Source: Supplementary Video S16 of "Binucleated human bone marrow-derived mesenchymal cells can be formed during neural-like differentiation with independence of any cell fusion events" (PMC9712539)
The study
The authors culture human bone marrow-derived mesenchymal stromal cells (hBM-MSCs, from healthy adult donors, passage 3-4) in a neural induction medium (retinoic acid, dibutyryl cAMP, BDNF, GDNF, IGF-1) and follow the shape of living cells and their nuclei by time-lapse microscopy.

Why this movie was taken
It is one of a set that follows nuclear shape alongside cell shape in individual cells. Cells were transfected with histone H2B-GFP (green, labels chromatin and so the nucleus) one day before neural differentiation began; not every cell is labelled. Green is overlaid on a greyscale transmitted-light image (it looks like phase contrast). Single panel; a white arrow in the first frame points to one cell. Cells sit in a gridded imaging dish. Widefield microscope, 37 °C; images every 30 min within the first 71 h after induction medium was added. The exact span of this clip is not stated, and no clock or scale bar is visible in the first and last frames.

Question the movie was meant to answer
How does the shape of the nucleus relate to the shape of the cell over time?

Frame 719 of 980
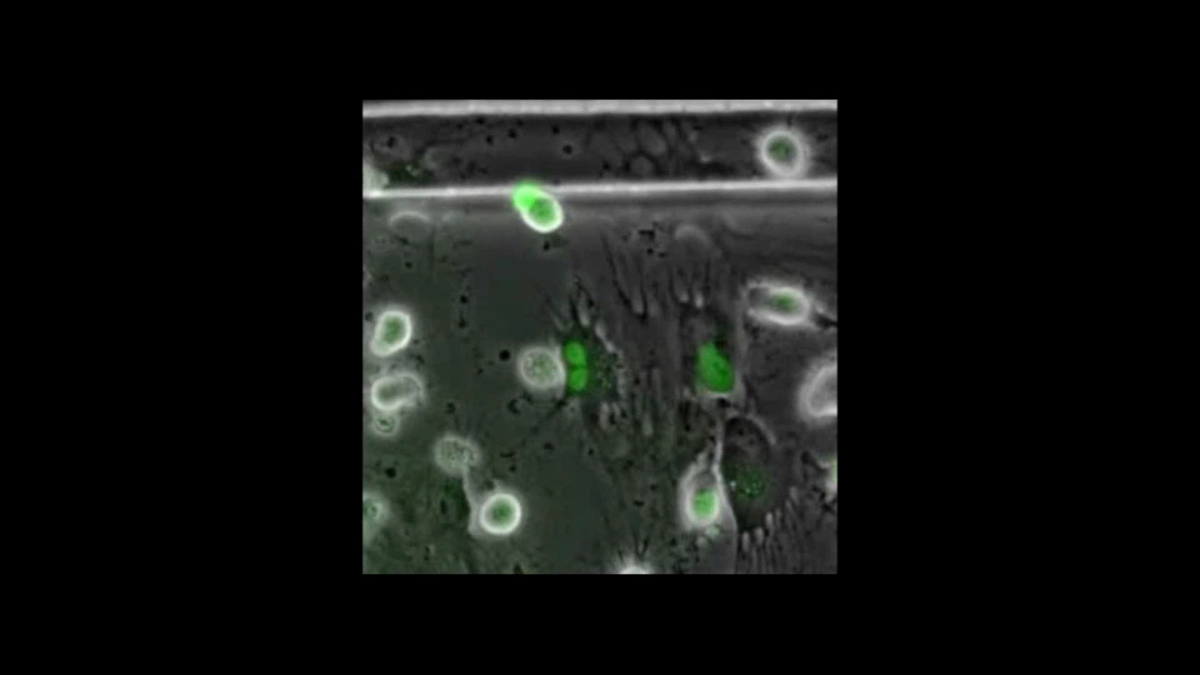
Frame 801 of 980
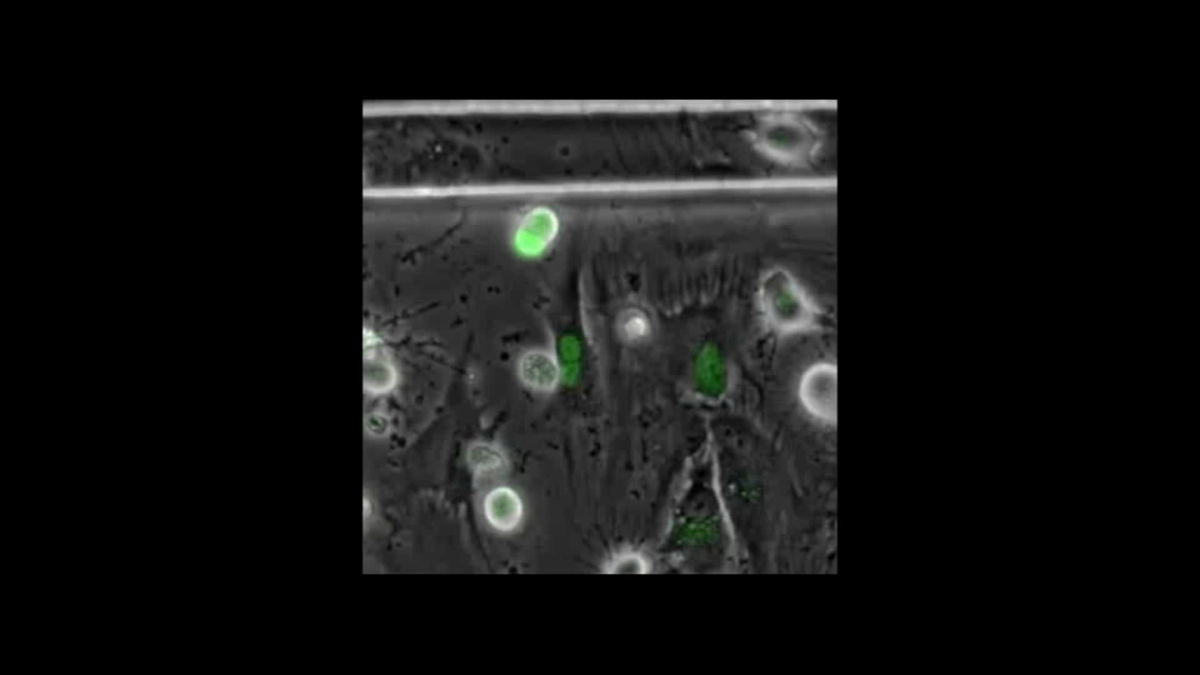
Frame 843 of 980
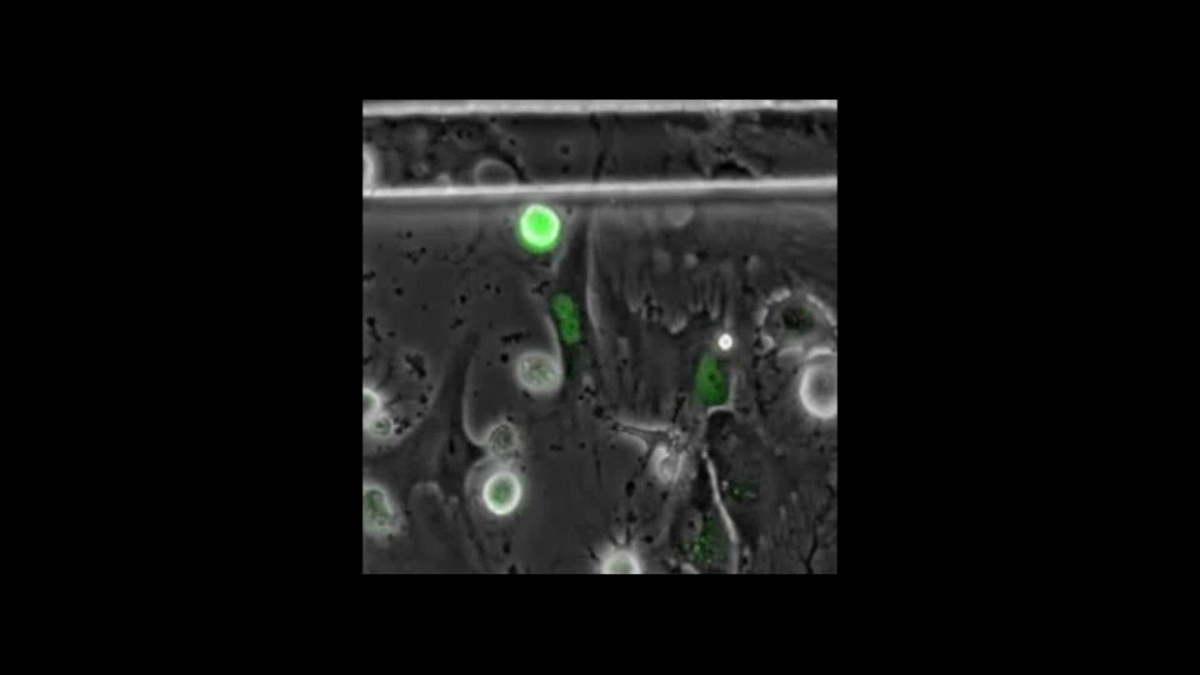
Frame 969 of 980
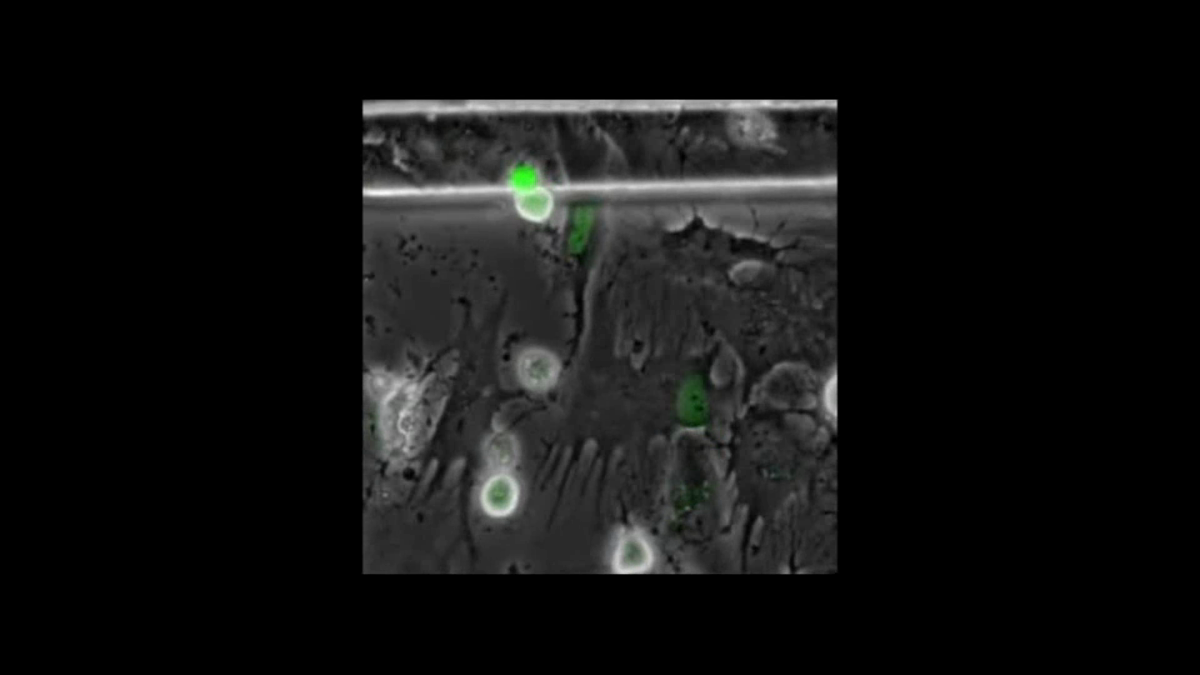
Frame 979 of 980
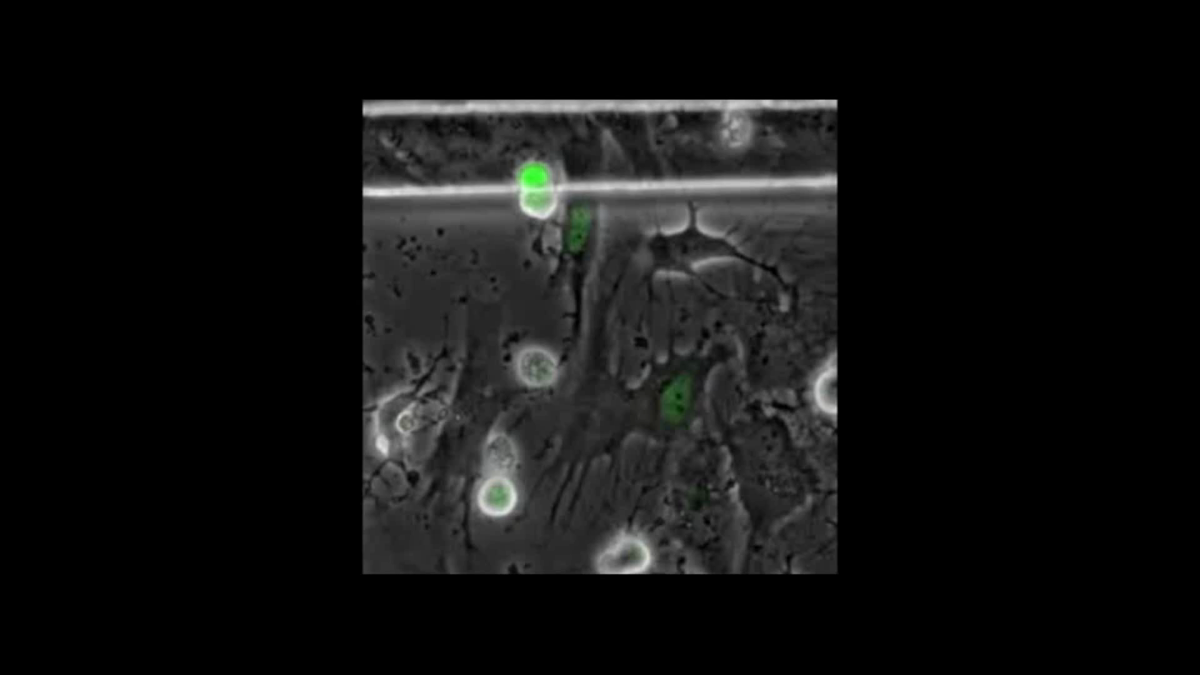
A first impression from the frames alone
Neuron-like shapes appear when smooth gaps open in a flat cell, and disappear when the gaps refill. Seen: smooth rounded gaps appear in or beside the sheet (frame 867), a larger one follows (895), and only a dark body with thin arms between concave margins remains (923). The area is sheet-like again by 951, and the arms return at 979. Inference: the 'processes' are struts left between openings, not growing neurites. Established knowledge: raised cAMP or low RhoA activity can make thin endothelial cells open and reseal transcellular gaps by a dewetting-like process. The medium contains dibutyryl cAMP, so a similar instability in stromal cells is a plausible, untested idea with consequences for scoring neural morphology.

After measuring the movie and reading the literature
Holes opening in flat cells can leave neuron-like arms
In neural induction medium some flat human stromal cells open smooth round holes and then turn into a dark body with thin arms, which can flatten again within about half an hour; this preceded 3 of the 7 flat-to-armed changes examined, while 3 others came from ordinary scalloped retraction of the cell edge.

Two tests limit this report. Asking whether arm pixels lay in sheet rather than gap one exposure earlier gave no clear answer (0.53, 0.27, 0.43, 0.33 against field levels 0.27, 0.40, 0.41, 0.20; poor mask). And only 4 of 7 hole windows had texture nearer to bare substrate than to sheet. The cause cannot be tested: there is no movie without dibutyryl cAMP, no Rho manipulation, and one image per 30 min.

The observation itself is real. With duplicates removed, 118 exposures remain. The unlabelled sheet is closed at f837, has enclosed round holes at f853, three holes with dark bridges at f863, closed ovals at f879 and f895, and is a dark body with thin arms at f913-f929. One exposure later it is sheet-like; arms return at f979. Bright-rim area follows: 15 px at f837, about 4,000 at f913-f929, 988 at f937, 480 at f963, 2605 at f979. A complete ring already stands in the sheet at f753.

Holes in flat cells recur in three of five movies opened: S15, S5 and S3. Whether they make arms is narrower. Of seven flat-to-armed changes viewed at full rate, enclosed holes came first in three (this event and two in the S5 cell), one was mixed, and three were scalloped edge retraction (S15 f923-f955; S3 f325-f483 and f959-f983). Holes also open and close without arms. In S3 round cells extend processes into free space with no hole stage (Fig. 2), as the authors say.

So 'struts between openings' is the better reading of the main event and of S5, inferred from order and shape, and not a rule for neuron-like cells. Retraction, a neighbouring cell's lamella and vacuoles all contribute somewhere.

The paper displays the hole stage in Fig. 3 at +40.5, +52-53 and +57 h, labelled 'switching lineages' or 'mesenchymal', but the text read does not describe it. This movie's own stills, Fig. S7b, could not be opened; the legend concerns nuclei. Both flat-to-neural changes in Fig. 3 are events in which holes came first, which bears on scoring extension versus retraction.

Resealing holes are established in endothelial cells with relaxed actomyosin. I found none reported in stromal cells. This is a new case of a known kind. Imaging every 30-60 s with membrane dye and interference reflection, with and without dibutyryl cAMP, would settle it.

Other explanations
1. Ordinary edge retraction leaving fibres: about 25% as the whole account of the main event, and the better account of 3 of 7 events. Concave margins at f913-f929 fit it. Against in the main event: closed internal holes at f853, f863, f879, f895 come first.
2. Spaces between separate or overlapping cells, about 10%. The lower border at f913-f929 abuts the ridged lamella of the H2B-GFP neighbour. Against: enclosed rings, and the S15 cell with one visible nucleus (f507-f539).
3. Vacuoles or macropinosomes, about 10%; some small S15 spots may be these, and 3 of 7 hole windows do not have bare-substrate texture. Against for large ones: debris visible inside the f753 ring, merging, and opening to the edge.
4. Growing processes with webbing between, about 15% for this event; the arm-position test does not exclude it and f913/f979 arm pixels overlapped earlier 'gap' more than chance. It is what happens in S3 round cells and in S5 f441-f517 (spokes, then fill-in). Against here: arms vanish within one exposure and dark bridges precede them.
5. Duplicate frames, focus or drift: under 3%; duplicates removed, vertical drift nil, repeats in other fields.
6. Phototoxic or late-culture stress as trigger: not excluded. It also occurs in unlabelled cells.
(Percentages overlap because routes can combine.)

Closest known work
Nearest opened: PMC5490010 (passages): transendothelial macroapertures and 'cellular dewetting', width limited to about 10 µm, arising from actomyosin relaxation; its reference list includes Maddugoda 2011 (title: cAMP signalling by edema toxin induces endothelial tunnels that reseal; not opened). Same: round holes in thin spread cells. Differs: endothelium, toxins, no neuron-like end shape.
- PMC8185649 (opened in passages): ROCK-inhibitor-induced holes in HUVECs and their closure. Endothelium only.
- PMC8187441 (opened in passages): same group, argues active neurite extension against cytoplasmic retraction; no holes in passages seen.
- PMC10848534 (opened in passages): same group and system, nuclear movement; no holes in passages seen.
- PMC10959525 and PMC2667250: search openings only.
Left as new: such holes in stromal cells in neural induction medium, and their preceding a neuron-like shape in two cells. Retraction as a source of neuron-like shape is an old argument, cited by the source paper itself; the older primary papers were not reachable.

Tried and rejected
- Arm-position test: inconclusive, poor mask, and one of four frames only was clearly in the expected direction.
- Texture test: 3 of 7 hole windows read like sheet.
- Mean brightness: cannot separate sheet from substrate.
- S15 bright-pixel count: did not track visible holes (1686 at f483 before, 1670 at f531), so S15 rests on eye alone.
- First fixed patches and vertical kymographs, dark-pixel counts: uninformative.
- S15 star cell (f939-f955), first thought a hole-made case: full-rate frames show edge scalloping, now counted against.
- Event counts are by eye, one observer, in cells chosen because they looked relevant; not a rate.

